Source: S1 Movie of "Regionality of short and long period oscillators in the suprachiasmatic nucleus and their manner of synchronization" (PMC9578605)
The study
The authors culture brain slices containing the suprachiasmatic nucleus (SCN), the centre of the mammalian circadian clock, from two- to three-month-old transgenic rats, and compare clock gene reporter signal between parts of the SCN, in untreated slices and after drug treatment or cutting.

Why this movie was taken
It is the basic recording of a horizontal SCN slice (150 µm thick) without any treatment. The rats carry Per2::dLuc, a destabilized luciferase driven by the Per2 promoter region; with luciferin in the medium, brighter grey means more reporter activity. A single greyscale panel shows the SCN, a bilateral pair lying either side of the third ventricle. Images came from a cooled EMCCD camera with long exposures (29 to 59 min). The printed clock gives hours since the start of measurement, from 000 to 120 hr over 121 frames, so about 1 h per frame. There is no scale bar, and the rostral and caudal ends are not labelled in the frames.

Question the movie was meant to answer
How does Per2 reporter luminescence behave over several days in the slice, and how does its timing compare between different parts of the SCN?

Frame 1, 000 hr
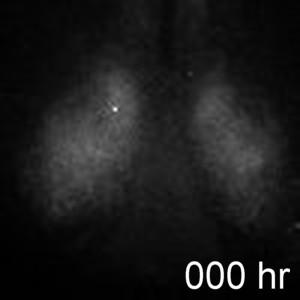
The two glowing lobes are the left and right SCN, paired clusters of small, densely packed neurons with glia, separated by the dim midline around the third ventricle. From other work, each neuron carries its own clock: CLOCK–BMAL1 switches on Per and Cry genes, and PER and CRY proteins return to the nucleus hours later to repress that transcription, then are degraded, so a cycle takes about a day. Neuropeptides such as VIP, GABA and electrical activity couple the cells, holding them to a common period while often leaving stable phase differences between regions. Because the luciferase is destabilized, luminescence should follow Per2 promoter activity with only a modest lag. A horizontal slice keeps the rostrocaudal axis within each nucleus, so the recording can test whether regions peak together or in sequence without any treatment.

At the start, Per2 reporter activity is low to moderate and spread along both nuclei, with only mild patchiness and far less signal in surrounding hypothalamus. Both sides are active at similar levels, so neither looks silenced by slicing. One frame cannot show whether expression is rising or falling, or which end leads. The isolated sharp point is probably a detector or cosmic-ray event, not an exceptionally active neuron.

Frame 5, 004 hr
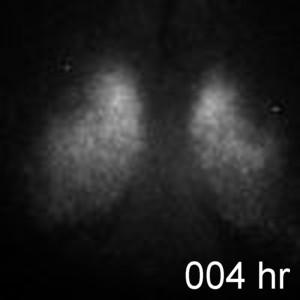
Per2 transcription is climbing in both nuclei, led by the cells at the end where the two SCN lie closest together beside the third ventricle. Luminescence there rises hour by hour to roughly twice its starting level, while the mid-nucleus brightens less and the far, laterally splayed end barely changes. A fairly even nucleus has become graded, probably because CLOCK–BMAL1 drive is strengthening as PER/CRY repression lifts, at an earlier phase in the near-midline cells than in the far ones.

The matching gradient on both sides suggests regional clock phase rather than local slicing damage. Luciferin entering the tissue should brighten all regions together, so it explains this poorly. A higher amplitude in the near-midline cells could still mimic a phase lead until the far end's own peak is seen. The frames don't show whether the leading end is rostral or caudal.

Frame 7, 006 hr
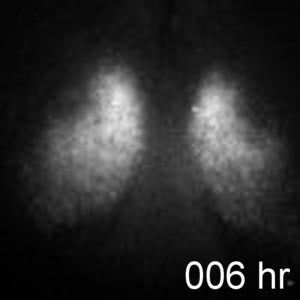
Per2 transcription keeps climbing in the near-midline cells, and mid-nucleus cells have now clearly joined the rise. Over these two hours luminescence climbs at each step in both nuclei. The ventricular side and mid-nucleus each gain about 40%, the near-midline tip about 30%, the lateral flank a similar share of its lower level, and the splayed end roughly 20%. The zone of strong expression, earlier confined to the end where the nuclei lie closest, now extends along the ventricular side into the middle of each nucleus.

The mid-nucleus gaining faster, in proportion, than the tip that rose first fits a graded order of clock phases. The apparent spread need not be a signal passing from cell to cell: neurons held at staggered phases by coupling would probably each release Per2 from repression in turn and look the same. The leading cells have not levelled off, so their PER/CRY feedback is not yet visibly winning, and differing amplitude remains an alternative to phase.

The sharp streak at one ventricular edge appears in a single frame, so it is probably a detector event rather than a neuron.

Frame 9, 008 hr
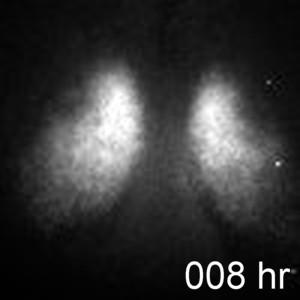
Per2 promoter activity is still rising in both nuclei, but the lead is passing from the near-midline tip to cells farther along. The strongest drive now fills a broad ventricular-side band from the near-midline end well into the middle of each nucleus. Over these two hours the tip gains only about 15% and is slowing, while the mid-nucleus gains about 30%. The centre of strongest expression therefore sits slightly farther from the tip than before, as expected if tip cells are nearing their peak and mid-nucleus cells are catching up.

The outer lateral flank and splayed end look almost unchanged beside the bright band, yet each gains about 20% of its own low level, much like the ventricular side. Their dimness here is therefore mainly a difference in how much Per2 reporter they make, and does not by itself show a later phase.

The brightest areas are now at the display's white limit, so a plateau there could be hidden. No region is clearly falling, so PER/CRY repression has not visibly overtaken CLOCK–BMAL1 drive anywhere.

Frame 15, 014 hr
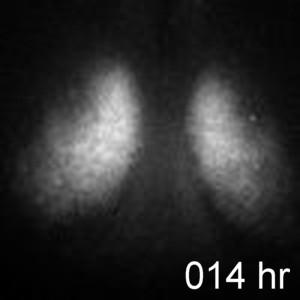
Both SCN have passed their first Per2 crest, with the near-midline cells turning over first and the far cells only about 1.5–2 h behind. Luminescence at the end where the nuclei lie closest is highest at about 9–10 hr, the mid-nucleus at about 10–11 hr and the splayed end at about 11 hr. By 14 hr every region is falling. The near-midline end has lost roughly a quarter of its peak light and the splayed end only about 10–17%, so the gradient has begun to flatten. PER/CRY repression is probably now overtaking CLOCK–BMAL1 drive, and with destabilized luciferase turning over, the drop in promoter activity soon shows as less light.

Between about 9 and 11 hr the two ends move in opposite directions, the tip slipping while the splayed end still gains a little. That strengthens the case for a real phase difference: amplitude alone would make regions rise and fall together, and luciferin loss would dim them all. The lag is small, and saturated pixels on the ventricular side blur the exact peak there. Both nuclei show the same order; whether it repeats next cycle remains open.

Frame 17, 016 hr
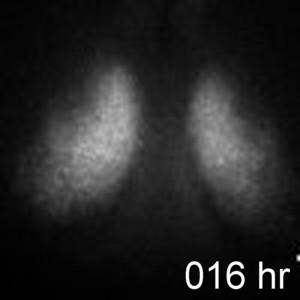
Per2 transcription is now being shut down throughout both nuclei, and the far cells are well into the decline too. Luminescence falls at both hourly steps. The near-midline end and ventricular-side band each lose about a fifth of their light over these two hours, while the mid-nucleus and splayed end lose about 15–17%. The mid-nucleus now equals or slightly exceeds the ventricular side, so the centre of remaining activity sits farther from the near-midline tip, as expected if PER/CRY feedback takes hold slightly later in cells farther along.

The similar fractional losses show how nearly together the regions are running in this first cycle: the splayed end turned over at about 11 hr, only 1.5–2 h after the leading end. Its peak was low in absolute light, perhaps because it holds fewer or weaker reporter-expressing cells within the slice. Falling light everywhere could include some luciferin loss or declining tissue health; recovery in the next cycle would argue against both as the main cause.

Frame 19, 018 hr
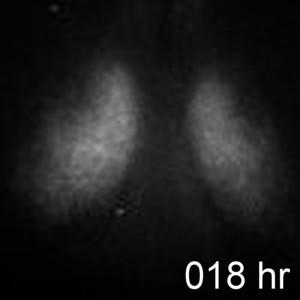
PER/CRY repression is still deepening across both SCN, and Per2 promoter activity has not yet reached its trough anywhere. Luminescence falls again at each hourly step. The near-midline end and ventricular-side band keep losing light, and the mid-nucleus now fades along with them but remains the strongest region. The splayed end and lateral flank lose less in absolute terms, partly because they had less to lose, so the nuclei are becoming more even.

This decline is gradual over hours, probably because neurons at staggered phases shut down one after another while existing reporter mRNA and luciferase take time to clear. With all regions now falling, this interval says less about phase order than the earlier opposite trends did. The next test is whether the near-midline cells are first to bottom out and rise again, which would also argue against luciferin loss or failing tissue.

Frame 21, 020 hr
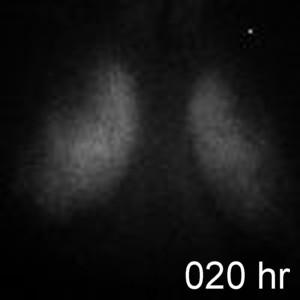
Both SCN are sinking toward the low phase of the Per2 cycle, with PER/CRY repression still outweighing CLOCK–BMAL1 drive in every region. Luminescence drops again at each hourly step, along the ventricular side, in the mid-nucleus and more weakly at the splayed end, and no group of cells is yet turning upward.

In the smaller nucleus, mid-nucleus cells have now faded to about the level of the near-midline end, while in the larger one they remain modestly the strongest. This levelling is what one would expect if the near-midline cells, which began falling first, are approaching their trough while the mid-nucleus catches up, but the difference is too small to show that their decline has slowed.

Both nuclei still glow above the surrounding hypothalamus. That remainder probably combines incomplete repression, cells at later phases and reporter not yet degraded; the movie cannot separate these.

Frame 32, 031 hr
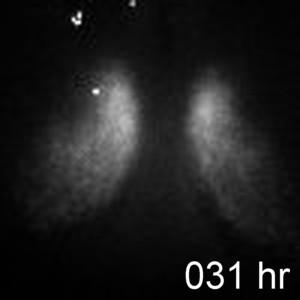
Both SCN have passed their first trough and begun a second Per2 cycle, with the near-midline cells turning upward first. Luminescence there bottoms out at about 23 hr, is recovering by 25–26 hr and climbs strongly to 31 hr. Mid-nucleus cells reach their minimum near 25 hr and the splayed end near 25–26 hr, so both are still dimming as the leading cells rise. The mid-nucleus brightens clearly by 29–31 hr, first along the ventricular side. The lateral flank and splayed end are also recovering by then but remain weak in absolute light. PER/CRY repression has probably decayed enough for CLOCK–BMAL1 to drive Per2 again, earliest in the near-midline neurons.

The same order in both nuclei, now seen at a trough as well as a peak, makes a lasting phase gradient more likely than a one-off response to slicing. The far end trails by about 2–3 h at this trough. Recovery without treatment also argues against luciferin loss or failing tissue as the main cause of the earlier decline. The pattern resembles that at about 4–8 hr, consistent with a roughly daily period, but the second peak is needed to estimate it.

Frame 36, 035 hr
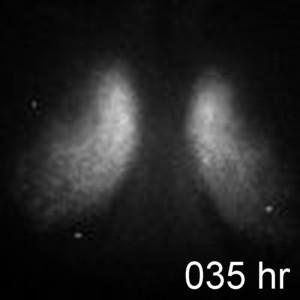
The near-midline cells are reaching their second Per2 peak while cells farther along each nucleus are still switching Per2 on. Luminescence at the near-midline end levels off by about 33–35 hr, with the tip perhaps starting to dim, whereas the mid-nucleus keeps brightening and the splayed end gains more modestly. Strong expression therefore extends farther down both nuclei. PER/CRY repression is probably starting to balance CLOCK–BMAL1 drive in the leading cells, while later-phase cells are still being released from it.

If the leading peak falls here, it comes roughly a day after the one at 9–11 hr, so the regional order has recurred without treatment at a near-daily period. Confirmation needs a clear fall at the near-midline end.

This peak is dimmer than the first, which came close to white. Less synchrony among neurons, declining luciferin or a fading response to slice preparation could each contribute; the movie cannot separate them.

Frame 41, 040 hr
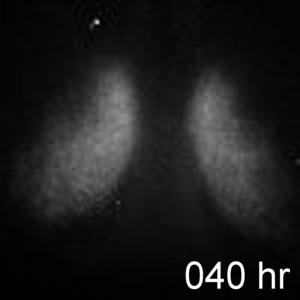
The near-midline cells have passed their second Per2 peak and are switching off, while later-phase cells hold on for a few hours longer. Near-midline luminescence crests at about 34 hr and fades step by step from 35–36 hr. The mid-nucleus crests at about 36 hr and has lost about a fifth of its light by 40 hr. The splayed end gains until about 37–38 hr and is only just slipping by 40 hr. The gradient along each nucleus has flattened, though the splayed end is still only about a third as bright as the ventricular side.

This supplies the clear fall that was missing: the leading peak follows the first by roughly 24–25 h. PER/CRY repression has probably overtaken CLOCK–BMAL1 drive in the near-midline neurons while later-phase cells are only now reaching that balance. Between 35 and 37 hr the near-midline end falls while the splayed end rises, in both nuclei, so a repeated phase order explains the pattern better than amplitude differences or luciferin loss. The far end now peaks about 3–3.5 h after the leading end, somewhat later than the 1.5–2 h of the first cycle.

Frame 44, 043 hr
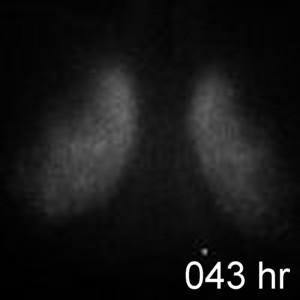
PER/CRY repression is probably now outweighing CLOCK–BMAL1 drive throughout both SCN, including the late-phase cells at the splayed end. Luminescence falls from hour to hour in the near-midline cells, the mid-nucleus and the splayed end, which has now lost about a fifth of the light it had at 37–38 hr or somewhat more.

That decline confirms the splayed end's second peak at about 37–38 hr, roughly 3–3.5 h after the near-midline peak. The far cells therefore took about 26 h from their first peak to their second, against about 24.7 h in the leading cells. The first interval may be distorted by slice preparation and by luciferin entering the tissue, but it hints that the regions are not yet holding a fixed lag.

With every region falling and the mid-nucleus nearly matching the ventricular side, this interval alone says little about phase order. Some luciferin loss could add to the dimming, so a third rise, led again by the near-midline cells, is the next test.

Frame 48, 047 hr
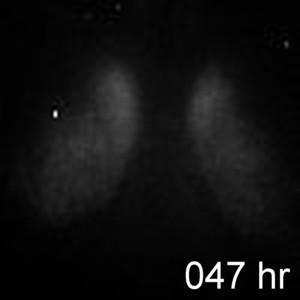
PER/CRY repression is carrying both SCN toward a second trough, but the near-midline cells now seem to be nearing its end while later-phase cells are still shutting down. Luminescence falls everywhere to about 45 hr. The near-midline end then fades more slowly, changing little from 46 to 47 hr, whereas the mid-nucleus and splayed end keep dimming. The mid-nucleus, which nearly matched the near-midline end at 43 hr, has dropped below it, so each nucleus is again strongest beside the ventricle at its near-midline end.

Because the near-midline cells started falling first, the simplest reading is that their PER/CRY repressors are already waning and CLOCK–BMAL1 drive is close to balancing them. That fits the first trough at about 23 hr there, one cycle earlier. A higher baseline of Per2 expression in these cells could leave the same contrast, and no region is clearly rising yet. An upturn led by this end would favour phase, and would also show that luciferin loss is not the main cause of the decline.

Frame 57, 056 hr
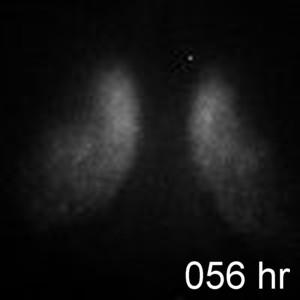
Both SCN have started a third Per2 cycle, again led by the near-midline cells. Those cells sit near their trough at 47–48 hr, edge upward by 50 hr and brighten clearly from 52 hr, while the mid-nucleus keeps fading until about 50 hr and the splayed end until about 51 hr. The mid-nucleus then recovers, most obviously along the ventricular side between 54 and 56 hr. The splayed end remains dim, about as bright as at 47 hr. CLOCK–BMAL1 drive is probably escaping PER/CRY repression in the same regional order as before.

Near-midline cells rising while later cells still fall favours a phase lead over the higher-baseline alternative raised at 47 hr, although baselines may differ too. Their trough comes about 25 h after the one at 23 hr, and the far end turns about 3–3.5 h later, slightly more than in the first cycle. The order has thus persisted at a near-daily period without treatment. Renewed brightening also means luciferin loss was not the main cause of the last decline.

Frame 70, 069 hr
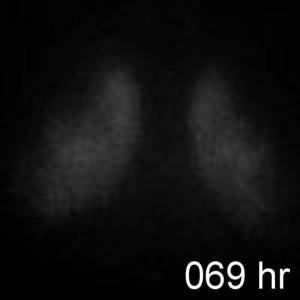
The SCN has run through its third Per2 peak, again as a sequence along each nucleus rather than all at once. Near-midline cells crest at about 58–59 hr and are fading by 62 hr. The mid-nucleus brightens until about 61 hr, while the splayed end crests at about 62–63 hr and then slips slowly as the leading end dims faster. By 67–69 hr every region is falling and the gradient is the flattest so far, although the splayed end stays about half as bright as the ventricular side. PER/CRY repression probably now outweighs CLOCK–BMAL1 drive throughout.

The leading peak comes about 24–25 h after the second, but the far end now trails by about 4 h, compared with 1.5–2 h at the first peak and 3–3.5 h at the second. The order is constant while the lag has widened, so the regions have been drifting apart slightly. Far cells may have a slightly longer period, or the network may be settling into its own phase arrangement after slicing; this interval cannot separate them. The third peak looks dimmer than the second; luciferin depletion, weaker cellular rhythms or loosening synchrony could each contribute.

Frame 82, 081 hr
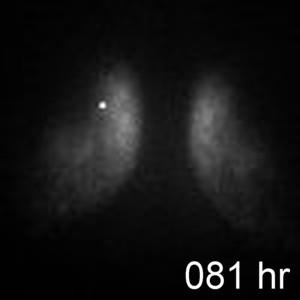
Both SCN have begun a fourth Per2 cycle, and the near-midline cells again escape repression first. Their luminescence bottoms out at about 71 hr, edges up by 73 hr and climbs clearly from 75 hr. The mid-nucleus is still fading until roughly 74–75 hr and the splayed end until about 76 hr. Mid-nucleus cells then brighten, mainly along the ventricular side from 77 to 81 hr, while the splayed end stays dim with only a slight gain.

Near-midline troughs at about 23, 48 and 71 hr give a period close to 24 h. The splayed end's troughs, near 26, 51 and 76 hr, are spaced by about 25 h, so its lag has grown from about 2.5–3 h to about 5 h. That is the drift expected if the far cells ran with a period roughly an hour longer, so independent or only partly coupled running cannot be ruled out here. If coupling is holding the regions together, the lag should stop growing; cutting the regions apart would show their own periods. The renewed rise again shows that luciferin loss does not drive the daily declines. The sharp point beside the larger nucleus lasts one frame, so it is probably a detector event, not a neuron.

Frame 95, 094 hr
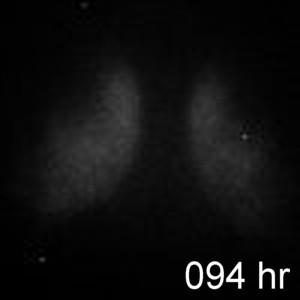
Both SCN have completed their fourth Per2 peak, with the regions switching off in the same order as before. Near-midline cells crest at about 83 hr and are clearly dimmer by 88 hr. The mid-nucleus strengthens to about 86 hr and the splayed end gains until roughly 87–88 hr, so the strongest expression spreads down each nucleus as its leading end fades. From 90 to 94 hr every region falls and the mid-nucleus nearly matches the ventricular side, with the splayed end at a third or so of that level. PER/CRY repression has probably overtaken CLOCK–BMAL1 drive first in the early-phase neurons, then throughout.

The leading peak follows the third by about 25 h, and the far end trails by about 3.5–4.5 h, much as it did at the third peak. The widening of earlier cycles has therefore paused, which fits regions settling toward a stable phase difference better than steady free drift. The ventricular-side band, about half as bright as at its first peak, is at least as bright as in the third cycle, while the splayed end has dimmed further. Steady luciferin loss alone would dim all regions together, so local rhythm strength or synchrony probably also changes.

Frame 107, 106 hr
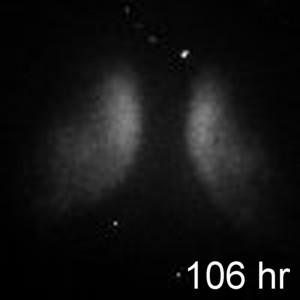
Both SCN have entered a fifth Per2 cycle, with the near-midline cells again first to escape repression. Their luminescence is lowest at about 95–96 hr, edges up by 98 hr and climbs clearly from 100 hr. Mid-nucleus cells keep fading until about 99 hr and the splayed end until about 100–102 hr. The mid-nucleus then brightens, mainly along the ventricular side from 102 to 106 hr, while the splayed end regains only a little. CLOCK–BMAL1 drive is probably outrunning waning PER/CRY repression in the early-phase neurons while later-phase cells are still shutting Per2 down.

The leading trough follows those at about 23, 48 and 71 hr at intervals of 23–25 h. The far cells now turn about 4–5 h later. That is more than the 2.5–3 h of the first trough but no more than at the previous one, so the early widening has not continued. Coupling that lets the regions settle at a new phase difference would give this pattern; unchecked drift should have widened the gap further. Both nuclei keep the same order, and their untreated recovery shows that falling overall light has not stopped the clock.

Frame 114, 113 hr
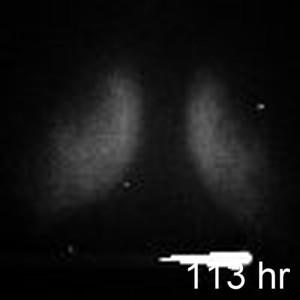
The near-midline cells have passed their fifth Per2 peak and are switching off, while cells farther along each nucleus switch on or hold. Near-midline luminescence crests at about 107 hr and is clearly fading by 110–113 hr. The mid-nucleus holds until roughly 110–111 hr before dimming slightly, while the lateral flank gains to about 111 hr and the splayed end to about 112 hr. By 113 hr the mid-nucleus approaches the ventricular side in brightness, though the splayed end is still only about a fifth to a quarter as bright. PER/CRY repression has probably overtaken CLOCK–BMAL1 drive first in the early-phase neurons, with the far ones near that balance.

The leading peak follows the fourth by about 24 h, and both nuclei keep the same order. The far end trails by about 4.5–5 h, against 1.5–2 h at the first peak and about 4 h at the third and fourth. The lag has therefore more than doubled over five cycles, mostly early on. Far cells could have a slightly longer period that coupling largely restrains, but the dim signal leaves slow further drift possible. The saturated streak beside the clock is a single-frame detector event.

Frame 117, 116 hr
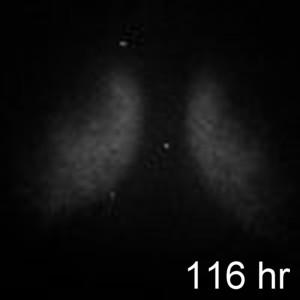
PER/CRY repression now probably outweighs CLOCK–BMAL1 drive through most of both SCN, as the fifth Per2 cycle moves from its staggered peaks into a general decline. The near-midline end and ventricular-side band lose most, about 15–30% in three hours, and the mid-nucleus now dims clearly too, while the splayed end slips by less than 10% in both nuclei. Each nucleus is therefore dim, with the mid-nucleus nearly matching the ventricular side, as at 43, 67–69 and 90–94 hr, so this phase too recurs at roughly daily intervals. The splayed end remains much the dimmest part.

The smaller loss at the splayed end fits its later phase, with repression only starting to win there. It places its fifth peak at about 112 hr, though the signal is so weak that noise limits the timing to an hour or so either way. Luciferin loss may add to the dimming, but alone it should lower all regions in proportion rather than flatten the gradient.

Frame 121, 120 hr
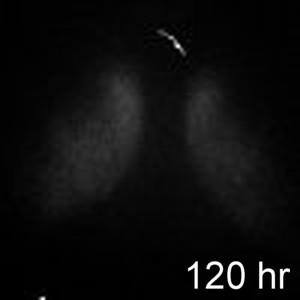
PER/CRY repression has probably carried both SCN close to their fifth trough, with the near-midline cells seemingly nearest the end of their decline. Luminescence falls through 119 hr in nearly every region. The near-midline tip then changes little to 120 hr, while the mid-nucleus and splayed end keep fading. The mid-nucleus, which was brighter than the tip at 113–116 hr, has dropped to about its level, and each nucleus is again slightly strongest beside the ventricle toward its near-midline end.

The same contrast appeared at 47 hr, just before those cells turned upward. With earlier leading troughs near 23, 48, 71 and 96 hr, one is due about now. The signal is faint, and no region is clearly rising when the recording ends, so a sixth cycle is expected rather than shown.

Over five days the untreated slice has kept a near-daily rhythm in which far cells always trail near-midline cells, by 1.5–2 h at the first peak and 4.5–5 h at the fifth. Most of that widening came in the first three cycles. This fits regions of slightly different period settling under coupling, but slow continuing drift cannot be excluded from this recording alone.

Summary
Each SCN neuron's clock runs on delayed feedback: from other work, CLOCK–BMAL1 drives Per and Cry genes, and PER/CRY proteins later repress them until they are degraded. In this untreated slice, Per2 reporter activity rose and fell together with that daily logic for five peaks, but not simultaneously across the tissue. Cells at the near-midline end and adjoining ventricular side peaked at about 9, 34, 58, 83 and 107 hr, with troughs near 23, 48, 71 and 96 hr and probably another due at 120 hr. The mid-nucleus followed at about 10–11, 36, 61, 86 and 110–111 hr. The splayed end peaked last, at roughly 11, 37–38, 62–63, 87–88 and 112 hr. Strong expression therefore moved down each nucleus every day, then the mid-nucleus drew level with the ventricular side as repression probably took over throughout, though the splayed end stayed dimmest. The order never changed, but the lag more than doubled, mostly in the first three cycles. Coupling probably limits further separation. Overall light declined strongly, but neither the rhythm nor its order was lost.

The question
Per2 luminescence oscillates with a period close to 24 h for five days without treatment, and the near-midline end leads the splayed end in both nuclei: by about 1.5–2 h at the first peak, 3–3.5 h at the second, about 4 h at the third and fourth and 4.5–5 h at the fifth. From the second peak on, the mean period is about 24.4 h at the leading end and 24.9 h at the splayed end. A spread of about 5 h also occurs in other rat SCN slices, running from dorsomedial to ventrolateral cells (PMC3162606). The movie answers clearly for rhythm and order, and for timing to within about an hour in the dim far end. Frames at 25, 50, 74 and 99 hr show the leading end rising while far cells still fall; 35–37 and 110 hr show it fading while far cells gain. The movie doesn't identify which end is rostral, or show whether the lag is fully stable. In the authors' FK-treated slice (S2 Movie) the same end leads, and the lag grows from 2–3 h to about 13–14 h, so regions can run at clearly different periods under that treatment.

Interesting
1. The lag widened, then nearly levelled off. The widening is fairly certain in both nuclei and at peaks and troughs alike; its cause is not. The first cycle may carry an effect of slicing, or far cells may have a slightly longer period held in check by coupling. Longer recordings, and recordings of the two ends cut apart, would separate these.

2. The lateral flank peaks about 2.5–3.5 h after the ventricular side from the second cycle on, so phase varies across each nucleus as well as along it. The pattern is fairly certain, its cause is not. Phase maps followed by AVP and VIP staining could test whether it follows cell type.

3. The splayed end is dim, yet its peaks are no broader than elsewhere, and it swings about twofold or more between trough and peak, as much as the near-midline tip. It probably has fewer or deeper cells rather than much weaker clocks. Single-cell imaging with cell counts would test this.

4. Light roughly halves between the first and later peaks, but the ventricular side loses no more between the third and fourth while the splayed end keeps dimming. Luciferin depletion, damped cells or local desynchrony could explain the fall; the decline is certain, the cause unknown. Adding fresh luciferin late, alongside single-cell recording, would test it.

